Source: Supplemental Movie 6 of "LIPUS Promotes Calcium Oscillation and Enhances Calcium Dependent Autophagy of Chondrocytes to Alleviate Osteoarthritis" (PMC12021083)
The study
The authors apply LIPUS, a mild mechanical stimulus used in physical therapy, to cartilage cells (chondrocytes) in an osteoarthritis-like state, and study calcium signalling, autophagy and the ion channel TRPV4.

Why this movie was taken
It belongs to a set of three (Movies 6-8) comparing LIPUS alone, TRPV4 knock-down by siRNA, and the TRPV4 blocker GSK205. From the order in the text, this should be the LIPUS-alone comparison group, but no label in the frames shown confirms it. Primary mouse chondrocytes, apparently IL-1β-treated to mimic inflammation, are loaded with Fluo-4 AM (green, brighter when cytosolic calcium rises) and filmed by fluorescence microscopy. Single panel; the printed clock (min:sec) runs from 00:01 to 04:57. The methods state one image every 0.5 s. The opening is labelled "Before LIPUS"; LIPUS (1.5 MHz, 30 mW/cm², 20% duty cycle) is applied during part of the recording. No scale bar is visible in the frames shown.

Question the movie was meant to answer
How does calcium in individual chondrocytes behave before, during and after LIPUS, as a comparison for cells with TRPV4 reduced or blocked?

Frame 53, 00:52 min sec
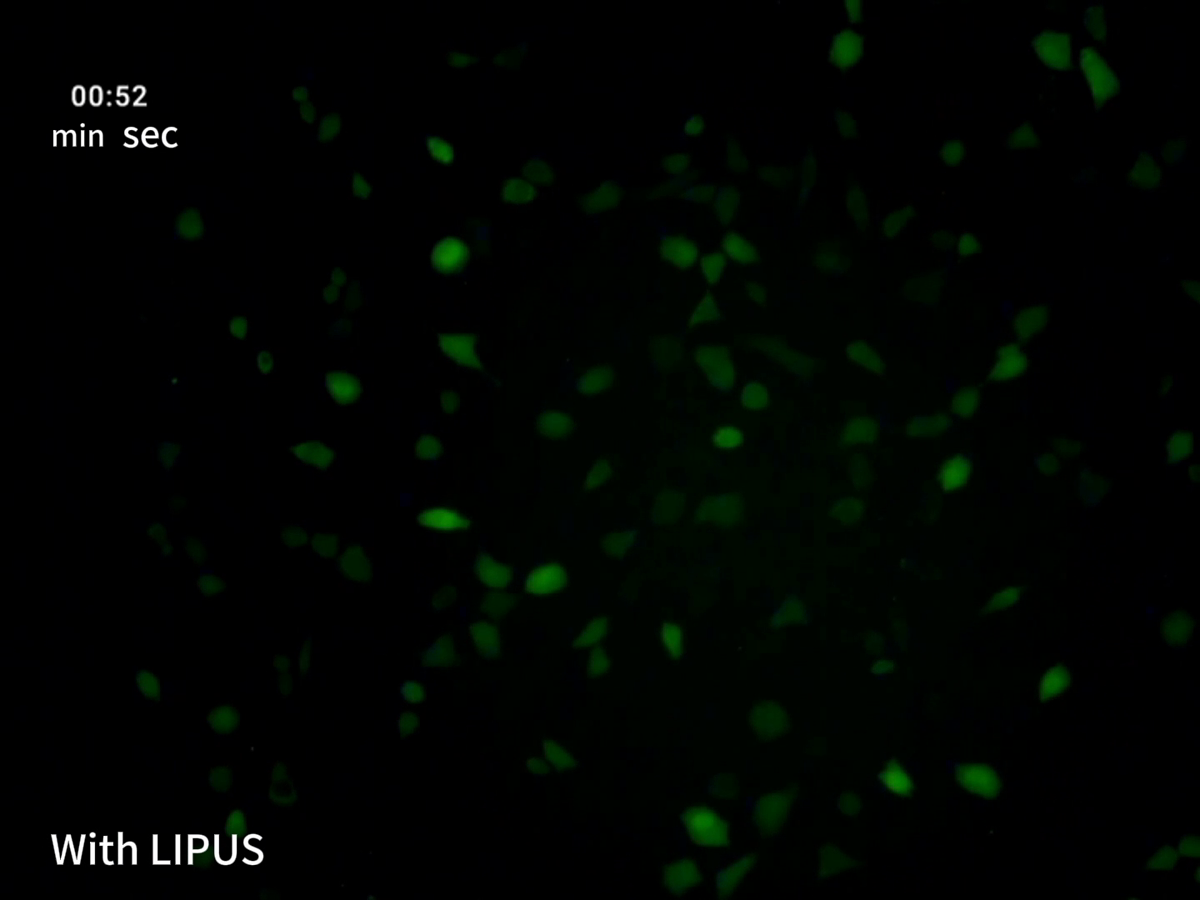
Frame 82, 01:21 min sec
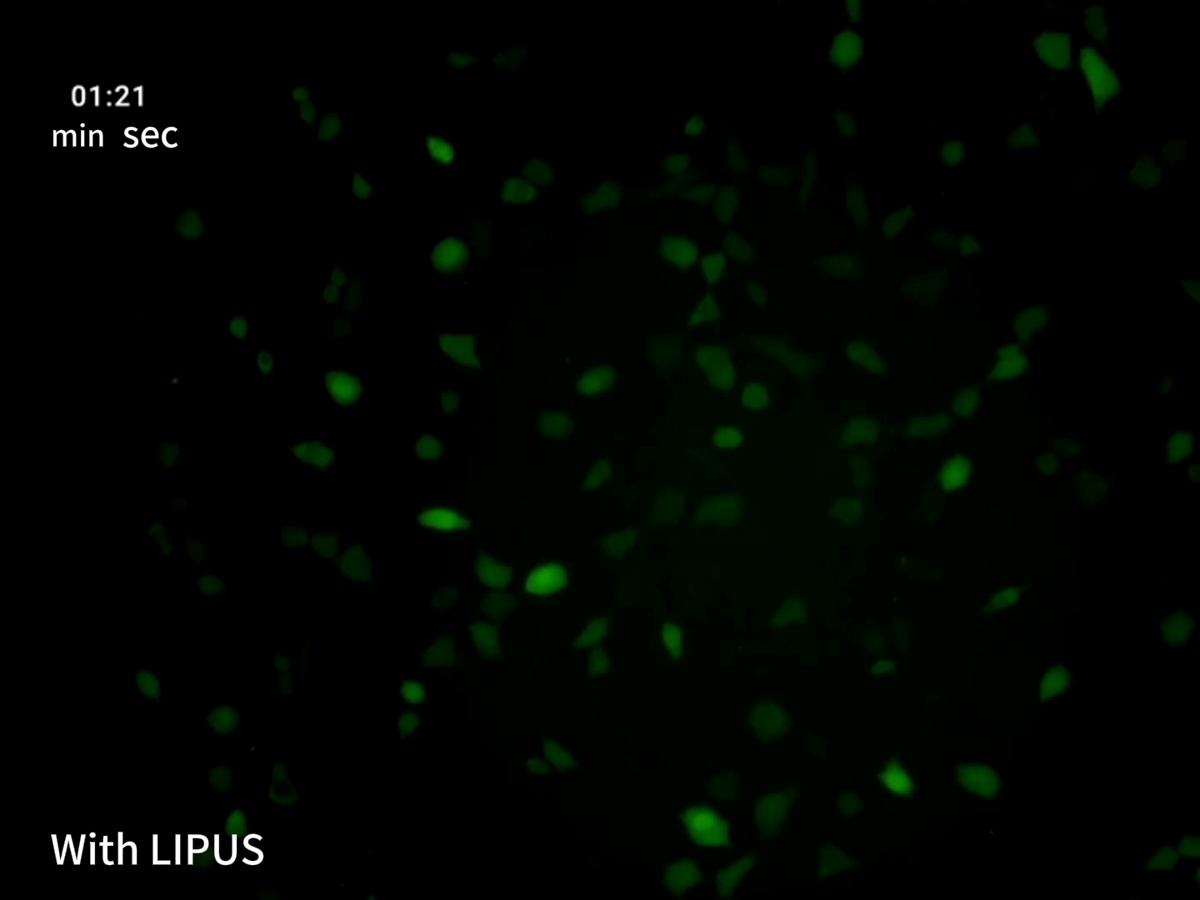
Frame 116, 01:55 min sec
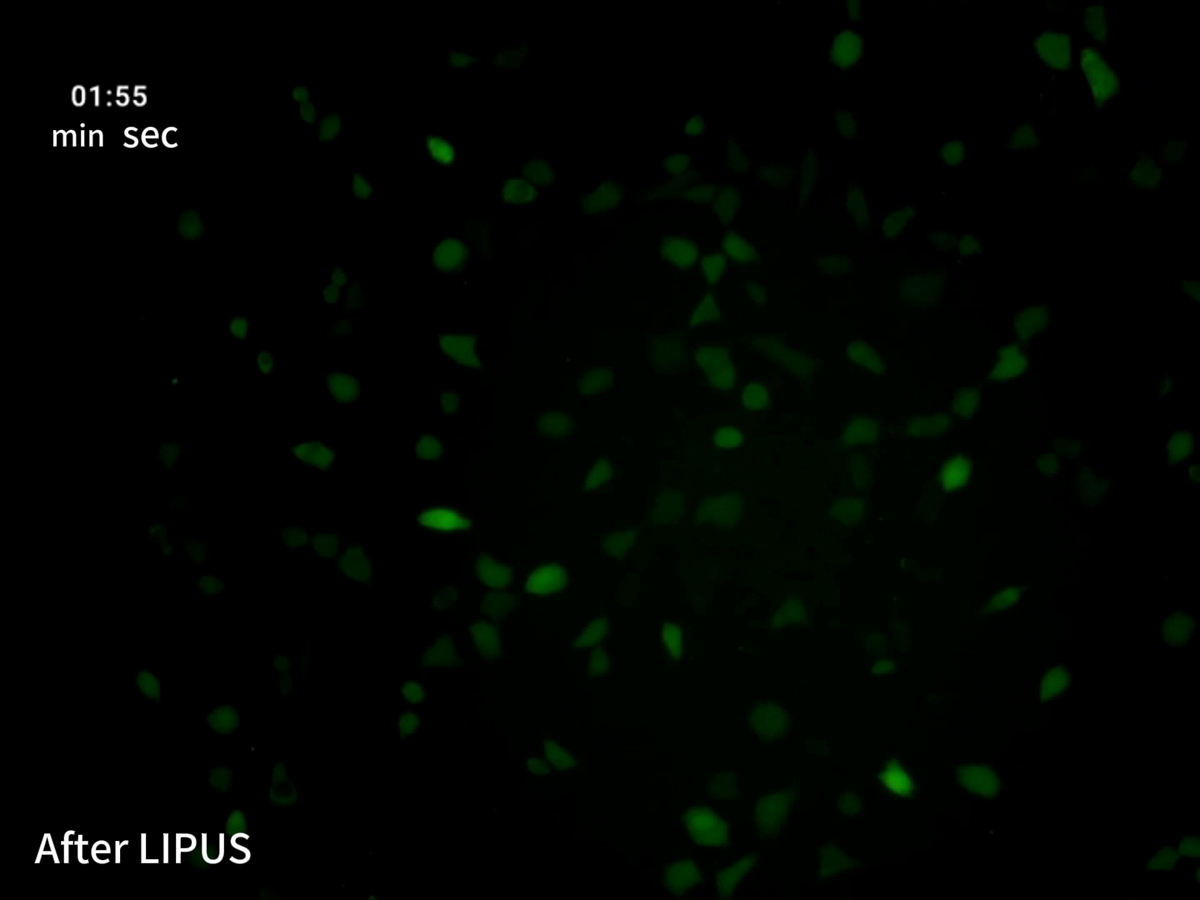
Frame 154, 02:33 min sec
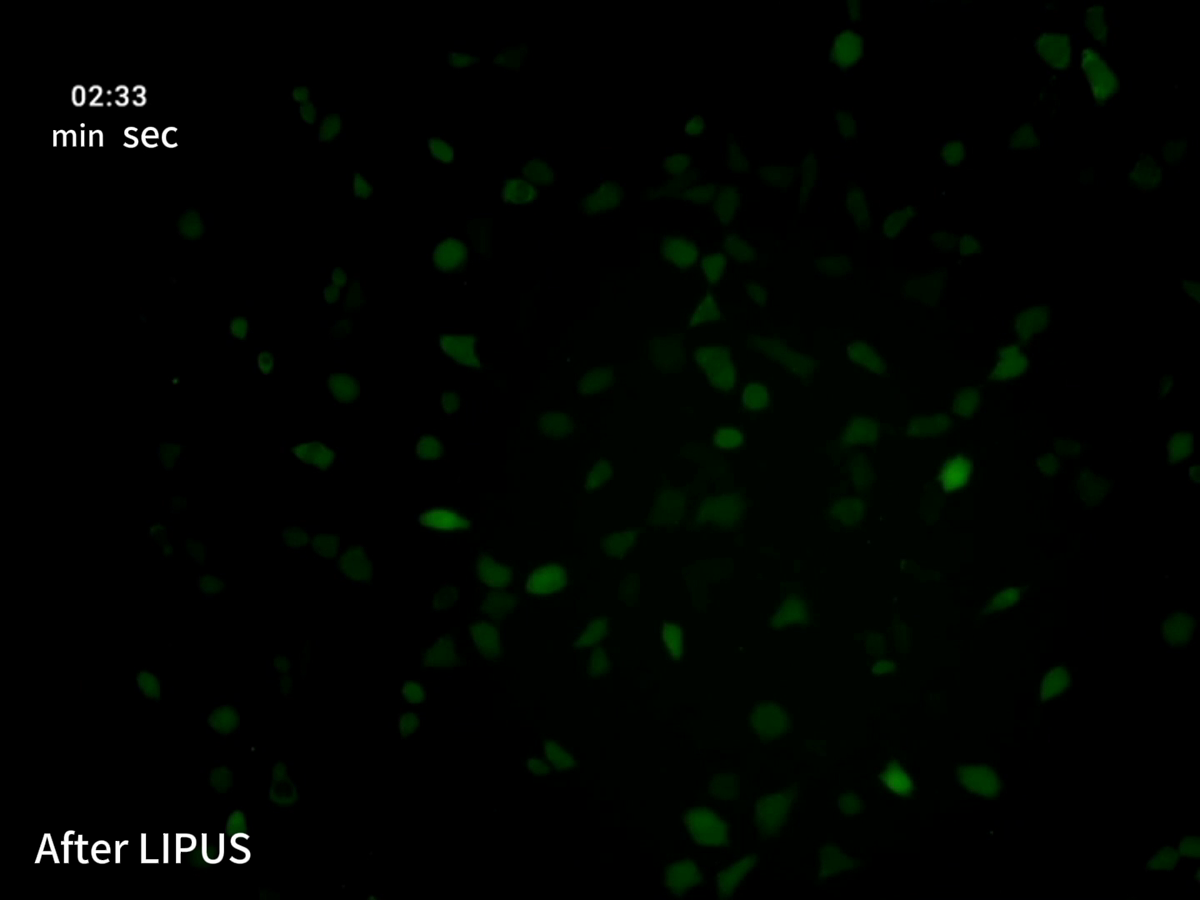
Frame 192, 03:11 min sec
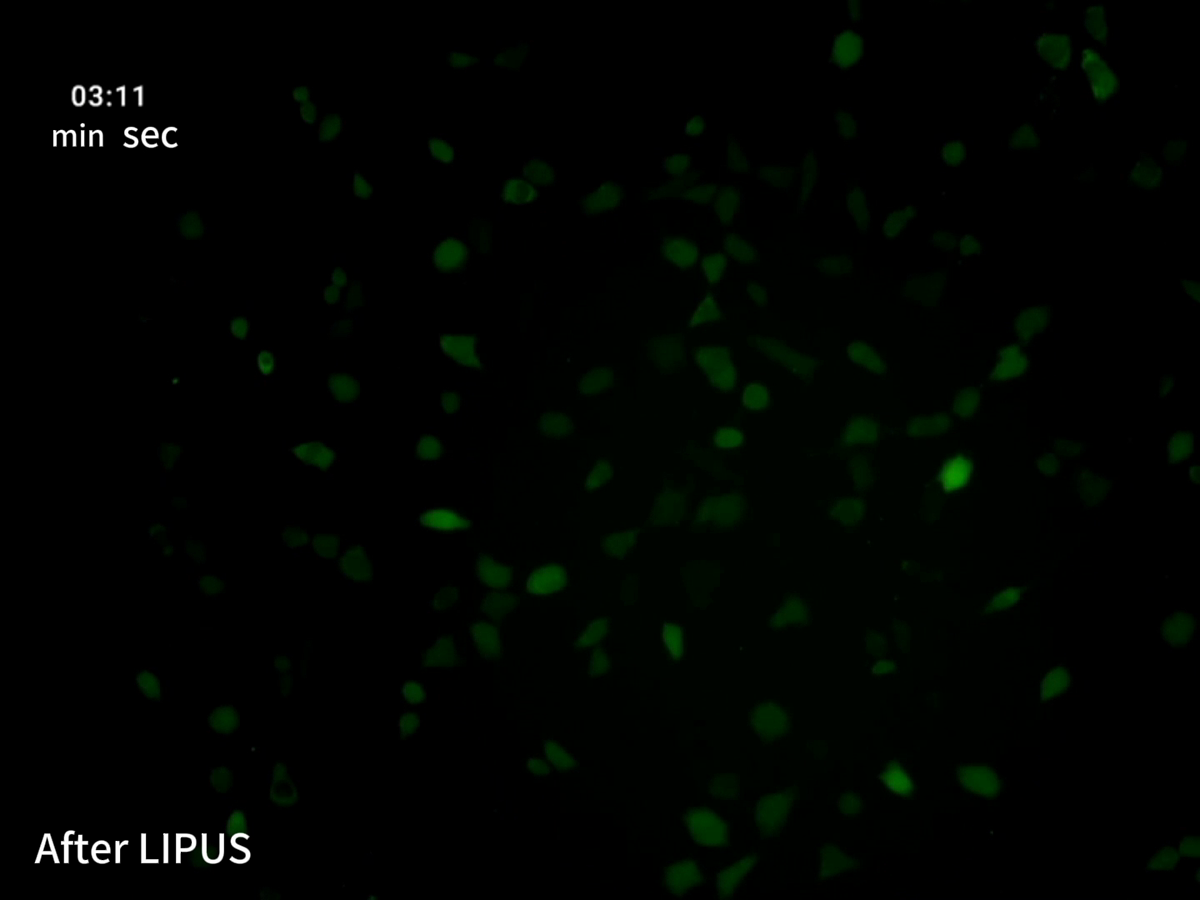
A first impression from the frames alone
Calcium pulses climb slowly and collapse fast, the reverse of usual transients; the frames may run backwards under the clock. In the notes 25 of 27 measured pulses fell faster than they rose (about 10 s up, about 4 s down), and none did the opposite. Calcium transients usually rise fast through regenerative release or channel entry and fall more slowly through pumping; most pulses in Movies 1 and 2 do so. The central haze also ends stronger here but fades in Movies 7 and 8. An inverted image sequence with the clock and labels added afterwards explains both. If the order is correct, the cells have an unusual slow ramp with abrupt shut-off, which would need a new explanation. Either outcome matters. I favour inversion with moderate confidence.

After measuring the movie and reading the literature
Ultrasound calcium movie probably runs backwards
In one movie of cartilage cells under ultrasound, 37 of 42 calcium pulses rise more slowly than they fall, and an image shift that accompanies the ultrasound in three of five sister movies sits at the mirror-image time, so the frames were probably put in backwards beneath the printed clock and "With LIPUS" label; the raw timestamps that would prove it are not available.

First, what is missing: raw timestamps, which alone would prove frame order, and a no-LIPUS control for the image shift used below (Movie 1 was not opened).

A calcium pulse normally has a direction: release or entry raises calcium quickly, pumps lower it more slowly (established knowledge). Movie 6 shows the opposite. Of 42 timed pulses, 37 rise more slowly than they fall, 3 do the reverse and 2 tie; by cell, 28 of 30. The cluster cell above the centre pulses five times, each a smooth accelerating climb followed by loss of 47-92% of its height in one frame. With the same code, fast rises are the majority in Movies 2, 8, 9 and 11 (36 of 41, 8 of 8, 57 of 74, 100 of 135); Movie 7 has too few pulses. The observation is confirmed, though slow-rise pulses exist as a minority elsewhere.

Shape alone cannot prove reversal, so I measured whole-field image shift. In 3 of 5 sister movies (2, 8, 11) the field is still before LIPUS, starts to move about 10-20 s after the label, then slows. In Movie 6 nothing happens at the labelled start or end. A matching shift lies at frames 196-256; read backwards that is 44-104 s, against 40-112 s in Movie 8 and 52-112 s in Movie 2. The speed profile correlates with Movie 8 at 0.95 reversed and -0.20 as printed. Movies 7 and 9 drift throughout and have no such step, and Movie 11 stops moving before its label ends. Haze ends higher in Movie 6 but fades in Movies 2, 7 and 8, though not monotonically in Movie 6.

Reversal explains pulse shape, mirrored shift and late haze together; a real slow ramp explains only the first. Evidence against is that Fig 5D plots the same pulses in the printed order, so any reversal precedes that plot too or the plot came from the movie, and that a few large cells have a slow tail that looks normal as printed. The cause of the shift and of the reversal is untested. I did not see the image of Fig S7A.

If reversed, timing relative to LIPUS changes. Pulse peaks before, during and after are 5, 17 and 20 by the labels (10.3, 17.3, 5.8 per min) and 2, 3 and 37 backwards (4.1, 3.1, 10.8 per min). This is one field, with very small counts in the first two reversed windows. The total number of pulses is unchanged, so comparisons of whole-recording totals are not affected; claims about timing are.

Most likely an image-order error, about 90%, in this one movie. It is a data-handling point, not new biology. No published correction turned up in my searches.

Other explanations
A. Correct order, real slow ramp with abrupt shut-off, the late shift being unrelated stage or focus movement (about 0.05). For: Fig 5D plots the same order; slow-rise pulses exist as a minority elsewhere; the tails noted above. Against: the majority is opposite in M2 and M9, which also received LIPUS; up to 92% of a pulse must be cleared in one frame; the shift's start, end and quiet phases match M8 and M2 only in reverse.
B. Measuring or display artefact such as bleaching, clipping, compression (about 0.02). For: the movie is compressed and haze is blocky. Against: the same code gives the opposite sign in 4 movies; drops of 7-8 grey levels per frame are not bleaching; no duplicate frames.
C. Frames in order, only the LIPUS labels or clock misplaced (about 0.01). For: movie label and Fig 5D bar disagree. Against: does not explain pulse shape.
D. Something else, such as partly reassembled or rescaled frames (about 0.02). No jump was seen in the shift trace.

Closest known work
PMC12021083 (opened): nearest. The same pulses are plotted in Fig 5D; what is left as new is the direction of the pulses, the mirrored shift and the inference of reversal, i.e. a data-handling point and not biology.
PMC13721939 (opened in passages): LIPUS, Fluo-4, the same microscope model and ultrasound settings in lymphatic endothelial cells; counts peaks; no asymmetry analysis or correction in the passages read.
PMC5719003 (opened in passages): spontaneous calcium in human cartilage chondrocytes; the passages obtained gave no rise or fall times, so it does not test the point.
PMC11055729, PMC6735402, PMC3368843 (abstracts only): LIPUS/TRPV4 or ultrasound-evoked calcium; nothing on transient shape there.
Searches for reversed frame order and inverted-sawtooth calcium gave no match, titles and abstracts of open papers only. That calcium transients usually rise faster than they fall is taken as established knowledge plus the sister movies, not from a paper I read.

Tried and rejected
Haze as the only time arrow: clipped and blocky after compression, and not monotonic in M6. Sharpness: confounded by calcium brightness; in M6 it peaks mid-movie, unlike the steady rise in M7 and M8. Median cell brightness: falls then rises in M6, rises in M9, so ambiguous. Derivative skewness over all cells: negative in M6 (74 of 106 cells) but also in M7 (56 of 83), and maximum fall exceeds maximum rise in M2, M7 and M8 too, so it does not discriminate; timed pulses were used. Cell texture at top right: smooth when bright, patchy when dim; no arrow. M7 and M9 shift: continuous drift, no LIPUS step. Movies 1 and 10 were not opened (limit of 5), so the no-LIPUS control for the shift is missing.

